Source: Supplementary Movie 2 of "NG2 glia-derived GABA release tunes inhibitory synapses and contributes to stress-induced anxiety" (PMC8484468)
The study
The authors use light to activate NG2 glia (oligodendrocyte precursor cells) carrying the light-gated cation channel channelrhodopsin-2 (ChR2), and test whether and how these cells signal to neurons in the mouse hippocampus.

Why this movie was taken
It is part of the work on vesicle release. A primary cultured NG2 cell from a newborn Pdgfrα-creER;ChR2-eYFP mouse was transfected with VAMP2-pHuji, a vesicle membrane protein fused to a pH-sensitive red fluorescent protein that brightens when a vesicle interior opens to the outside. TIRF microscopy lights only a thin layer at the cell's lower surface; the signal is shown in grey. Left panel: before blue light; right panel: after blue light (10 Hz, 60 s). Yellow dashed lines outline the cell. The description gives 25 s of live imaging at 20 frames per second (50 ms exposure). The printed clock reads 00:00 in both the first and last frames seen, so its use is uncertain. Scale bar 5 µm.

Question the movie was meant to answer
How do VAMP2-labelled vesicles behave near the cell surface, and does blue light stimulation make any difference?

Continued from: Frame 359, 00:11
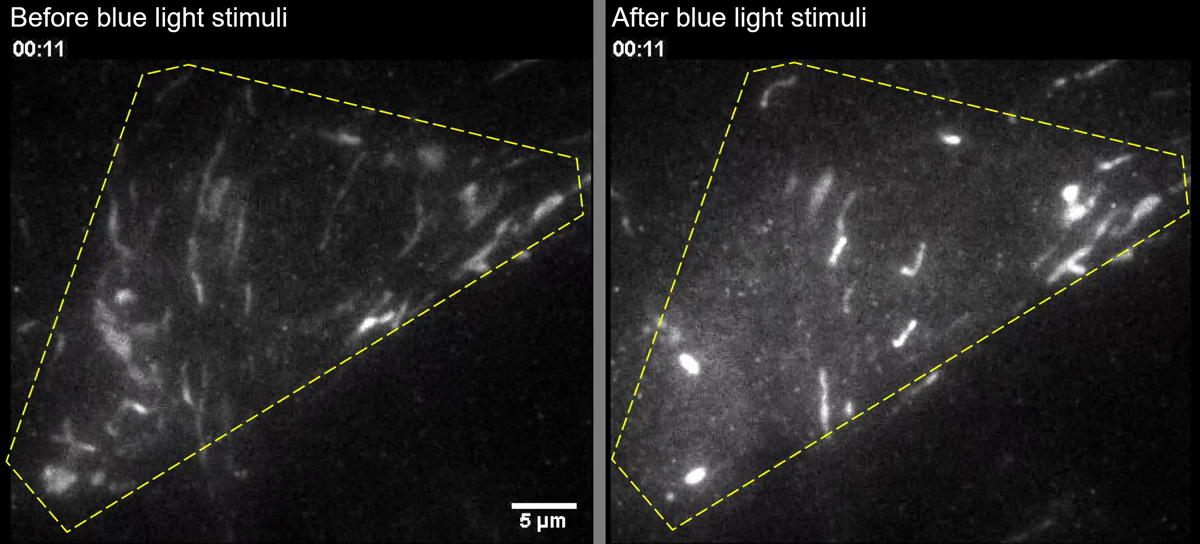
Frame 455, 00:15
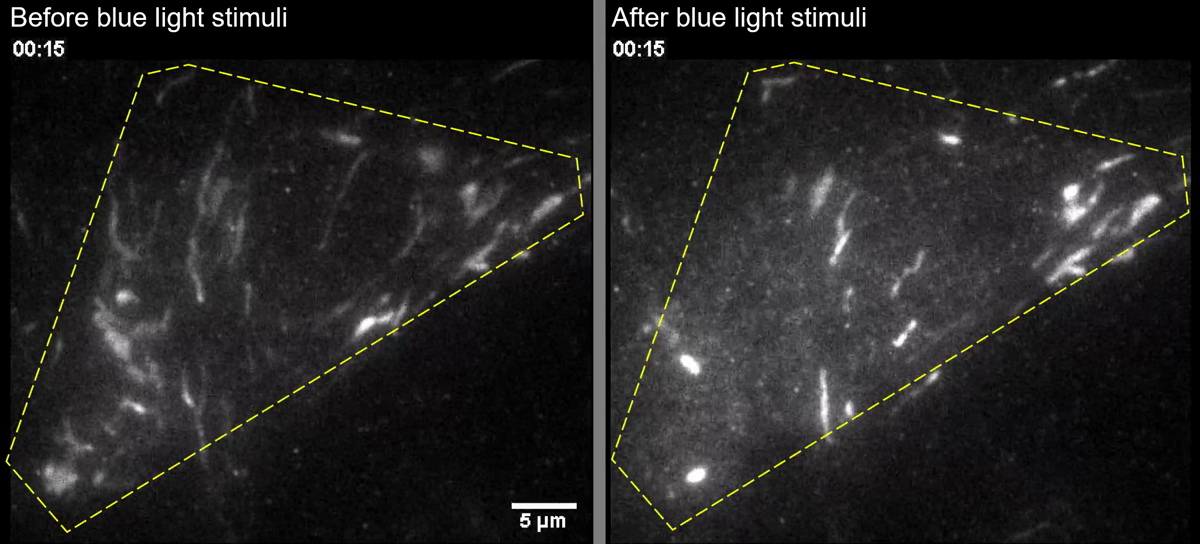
After light, the NG2 cell enters a quieter phase in which VAMP2 already in the diffuse pool evens out and no new cloud appears. Over about three seconds the flank veil thins by roughly a tenth, much more slowly than the last cloud spread in its first half second, and remains as a faint, grainy background. This is what surface VAMP2 would do if sideways mixing were nearly complete and retrieval with reacidification were slow, although bleaching probably adds to the fall. The main clump has not re-formed, which modestly supports its having emptied rather than drifted briefly out of the illuminated layer.

The hook-shaped mid-cell compartment loses its bright bend over the first second or two, then straightens into a thinner, wavy tubule. It leaves no halo, so it is probably being pulled or redistributing its VAMP2 internally rather than fusing. The flank streak and corner spot stay compact, and the thin vertical compartment and one of the far-tip bars still brighten, so VAMP2 is accumulating in some compartments while the surface pool thins. Before light, the network shows only slight reshaping.

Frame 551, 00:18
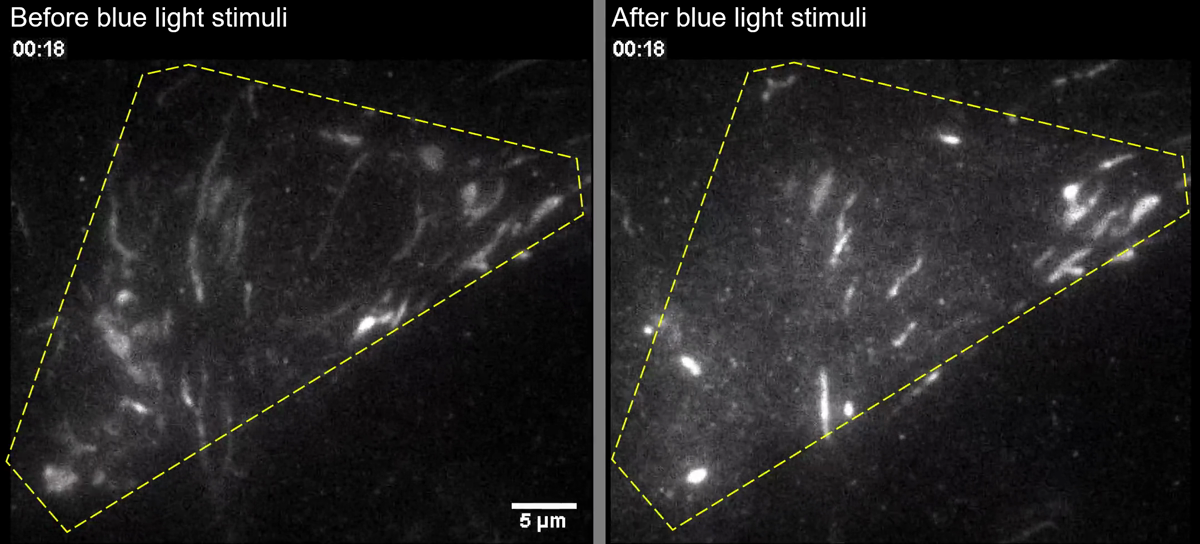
After light, the NG2 cell stays in its quiet phase: the diffuse VAMP2 pool thins slowly and evens out between flank and mid-cell, with no new cloud. The flank streak, corner spot and thin vertical compartment remain compact. The release-like activity after stimulation therefore seems episodic, with several seconds now passing without a strong candidate event. The slow loss of the veil fits gradual retrieval and reacidification, though bleaching could produce the same fall.

Tubular compartments keep moving. The wavy mid-cell tubule straightens over about two seconds, then bends again while staying in one piece, as a flexible membrane tube under changing tension or motor pull might. The short dumbbell-shaped compartment nearer the long edge dims gradually without a halo, so it is probably tilting out of the illuminated layer rather than fusing. A punctum just outside the flank outline fluctuates and ends brighter, but it does not spread and may not belong to this cell.

Before light, the network shows only slight reshaping.

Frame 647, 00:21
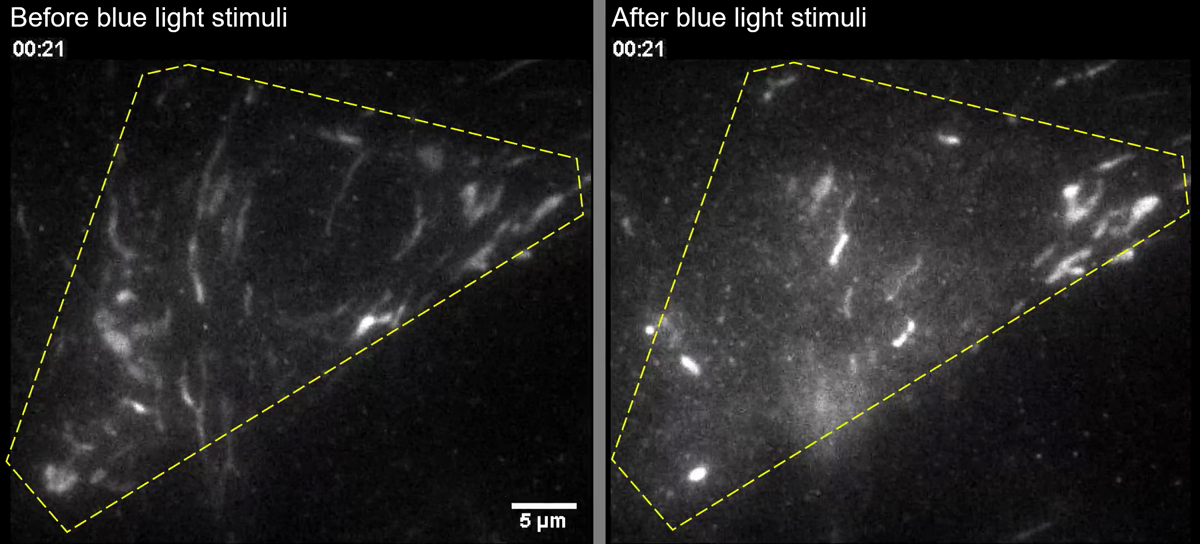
After light, the quiet phase ends as the NG2 cell produces two release-like events near the long edge, the second with a visible source. Just before 00:20, an irregular VAMP2 cloud several micrometres long appears within about 0.15 s between mid-cell and the far-tip bars; a small streak on the edge beside it smears and disappears in the same moment, a punctum shows briefly within the cloud, and the haze then rises in mid-cell as the cloud fades. Its source is not resolved.

The thin vertical compartment, about 5 µm long and brightening for many seconds, then spills. A halo appears around it at about 00:20.7 while it is still sharp; it shortens to a blurred core and is gone some 0.8 s later, leaving a broader, dimmer cloud. The small spot beside it vanishes too. Loss of the compartment with simultaneous outward spread fits a tubular carrier fusing and draining VAMP2 into the surface membrane over several tenths of a second. The halo still widens faster than membrane diffusion should allow, and a streak blurred away and re-formed near here earlier, so local membrane movement is not excluded.

The dumbbell-shaped compartment brightens again, supporting reversible movement, while a mid-cell tubule's lower part becomes a compact, bright rod. Sharp neighbours argue against general defocus. Before light, only slight reshaping occurs.

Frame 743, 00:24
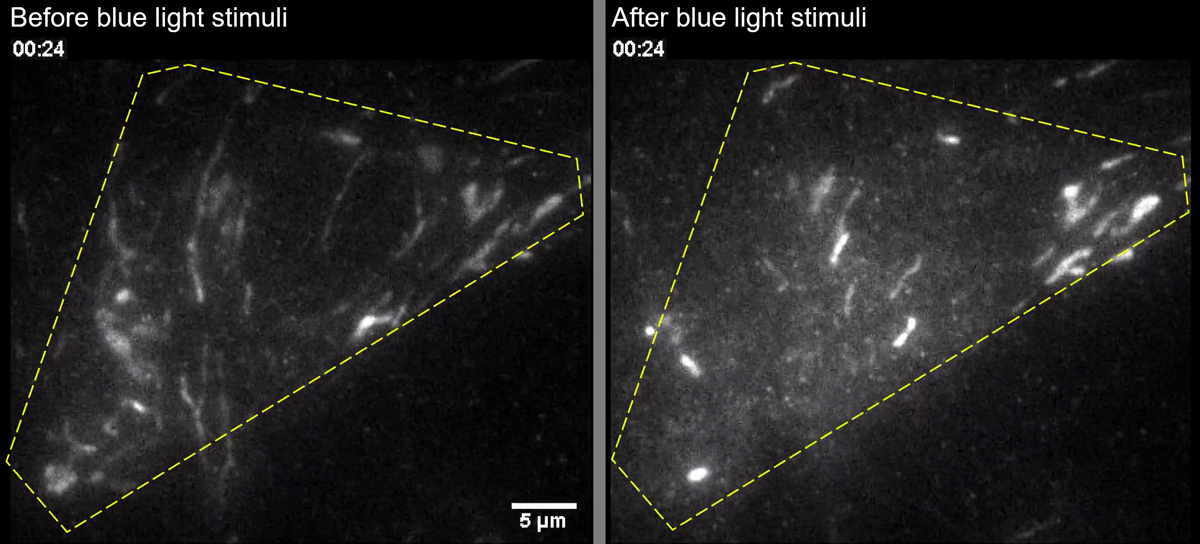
After light, VAMP2 from the latest release-like event finishes mixing into the NG2 cell's surface pool. The cloud near the long edge broadens inward, away from the edge, and fades over about two seconds, then leaves a nearly even, grainy veil. The vertical compartment does not re-form in the roughly three seconds that follow, while the flank streak, corner spot and mid-cell rod stay sharp. This strengthens the case that a tubular carrier emptied by fusion, although a streak near here returned once before and local membrane movement is still possible.

Two small streaks beside the vanished compartment dim gradually without halos, so they are more likely moving or bleaching than fusing. In mid-cell, a faint curved tubule appears within about the last second, probably sliding into the illuminated layer.

Before light, the network keeps its layout and again forms no cloud. Spreading clouds appear only after stimulation in this cell, which fits light-evoked release, but one cell cannot establish the cause.

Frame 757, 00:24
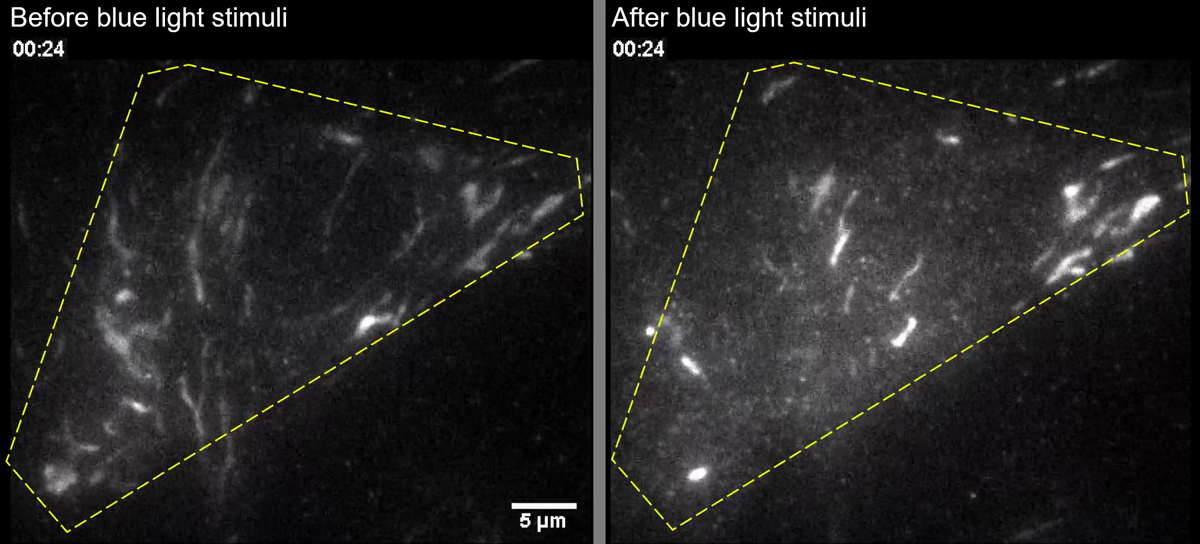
After light, the NG2 cell ends the recording quietly. Over less than a second, VAMP2 stays as a nearly even, grainy surface veil, and no new cloud forms or spreads. The collapsed vertical compartment is still missing, with only faint, short streaks near its old site, so it has not refilled or returned within this recording. That modestly favours emptying by fusion over brief movement out of the illuminated layer.

The mid-cell rod, the short dumbbell-shaped compartment, the flank streak and the corner spot remain compact, so much of the VAMP2-bearing membrane was not released. The faint curved tubule that had just appeared in mid-cell becomes patchy without a halo, probably because parts of it are leaving the illuminated layer.

Before light, the network again barely changes. Over the whole recording, this cell shows episodic, selective, release-like events only after stimulation, at larger tubular or clustered compartments more clearly than at single small vesicles. Light-evoked fusion is the likely explanation, though shifting contact with the glass could still contribute.

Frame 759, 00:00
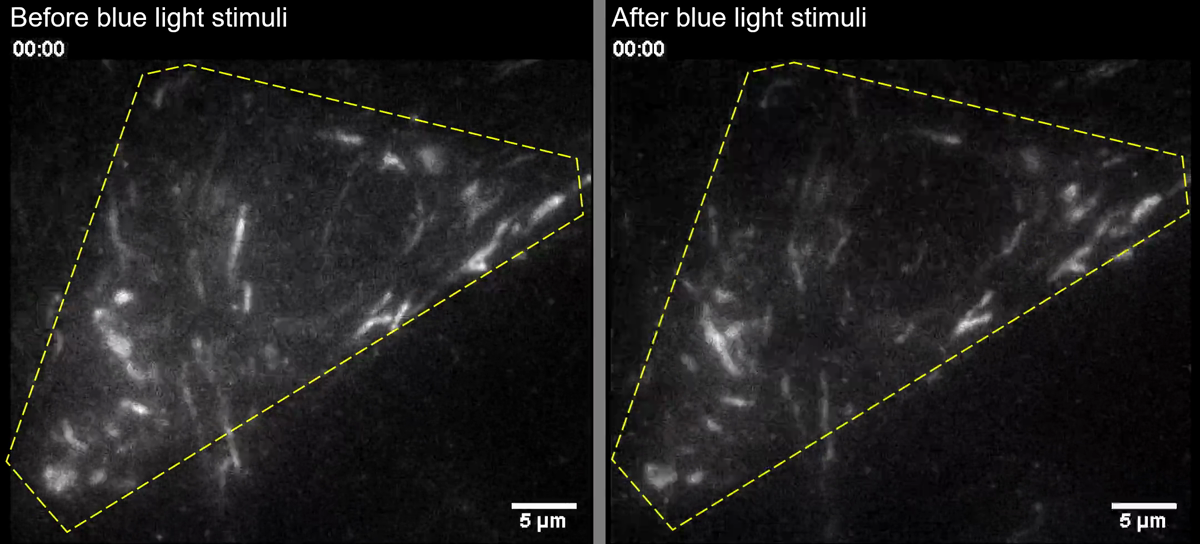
The NG2 cell has not refilled or reversed its release here. The clock has returned to 00:00 and both panels match their opening views, so the movie has looped, and the reappearing main clump and thin vertical compartment are not recovery.

The restart lets us compare start with end. After light, the cell begins with a dark underside and an intact clump, and ends with the clump and vertical compartment gone and a brighter VAMP2 veil, while before light the whole underside dims by about a fifth. Bleaching alone would lower that background, so the net gain fits VAMP2 moving from compartments into the neutral-pH surface membrane, although closer contact with the glass could add to it.

The low starting haze, no higher than at the end of the pre-light recording, also suggests that little VAMP2 had accumulated at the surface by then, so visible release probably lagged the light, unless earlier VAMP2 had already been retrieved. The bright central streak missing when the post-light recording starts had already faded by the end of the pre-light one, so its loss cannot be attributed to light.

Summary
The NG2 cell carries VAMP2-pHuji in compartments near its underside, including tubules and clumps micrometres long. Opening ChR2 should depolarise the cell and raise calcium, which could drive SNARE-mediated fusion and spread VAMP2 into the surface membrane, where neutral pH keeps pHuji bright. Before light, these compartments reshape modestly (a central streak and one small compartment fade), but no cloud spreads.

After light, diffuse VAMP2 signal builds slowly on one flank, surges just after 00:02 and sweeps nearly 30 µm to the far tip in a little over half a second, blurring compartments as it passes. It thins by 00:05 and a second wave follows from about 00:07. Some compartments, such as the far-tip bars, then return, so not every loss was release. Just after 00:08 the main clump, a V-shaped mid-cell compartment and a rounded one near the far tip blur and disperse for good. Around 00:09 a local cloud appears on the flank, then widens and fades by 00:11. After a quiet phase, one cloud appears near the long edge just before 00:20, and at 00:20 to 00:21 a 5 µm tubule there drains into a spreading halo and does not re-form by the end. Several neighbours stay compact throughout, so loss is selective. The final return to 00:00 is a loop, not recovery.

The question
Partly answered. Before light, VAMP2 compartments mostly hold position, bend or fade without releasing clouds (left panel, whole recording). After light, diffuse VAMP2 rises in two waves and some compartments vanish as clouds spread (right panel, 00:02 to 00:03 and 00:07 to 00:08; most clearly around 00:09 to 00:11 and 00:20 to 00:21). This is a clear difference in this cell and fits light-evoked fusion. It lies in large clouds: brief small puncta occur at similar rates in both recordings once allowance is made for the brighter background. The movie does not prove cause: it shows one cell, a fixed before-then-after order and no ChR2-negative or unstimulated control. Changing contact with the glass could also alter a TIRF signal, and probably contributes, because the waves and clouds spread faster than a membrane protein diffuses. Blue light can itself re-brighten pHuji (PMC7930027), but the post-light recording starts no brighter than the pre-light one ends, so that does not explain the later rises. The movie does not show what cargo is released or whether neurons respond.

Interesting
1. The clearest release-like sources are a long tubule and a clump. VAMP2 events reported in cultured oligodendrocyte-lineage cells are small puncta (PMC9508103), so stimulation may recruit endosome-like carriers here. Moderate confidence. Test with endosomal and lysosomal markers, a separate membrane dye to monitor glass contact, and tetanus toxin, which cleaves VAMP2.

2. Compartments are visible before any apparent fusion, although acidity should quench pHuji, which brightens about 22-fold from pH 5.5 to 7.5 (PMC7930027). Their lumens may be only mildly acidic, they may contain much VAMP2, or they may already connect to the surface. Low confidence in choosing among these. Test with a brief impermeant acid wash, which dims only surface-connected pHuji, then ammonium chloride to neutralise internal compartments.

3. The first changes cross the cell as a travelling front, and later events are selective and separated by quiet seconds, extending to about 00:20. A calcium wave could trigger fusion in turn, or a contraction could move the underside, and signalling might outlast the light. Moderate confidence in the pattern, low in its cause. Test with simultaneous calcium imaging, calcium chelation and channel blockers, and longer recordings of many cells with ChR2-negative controls.

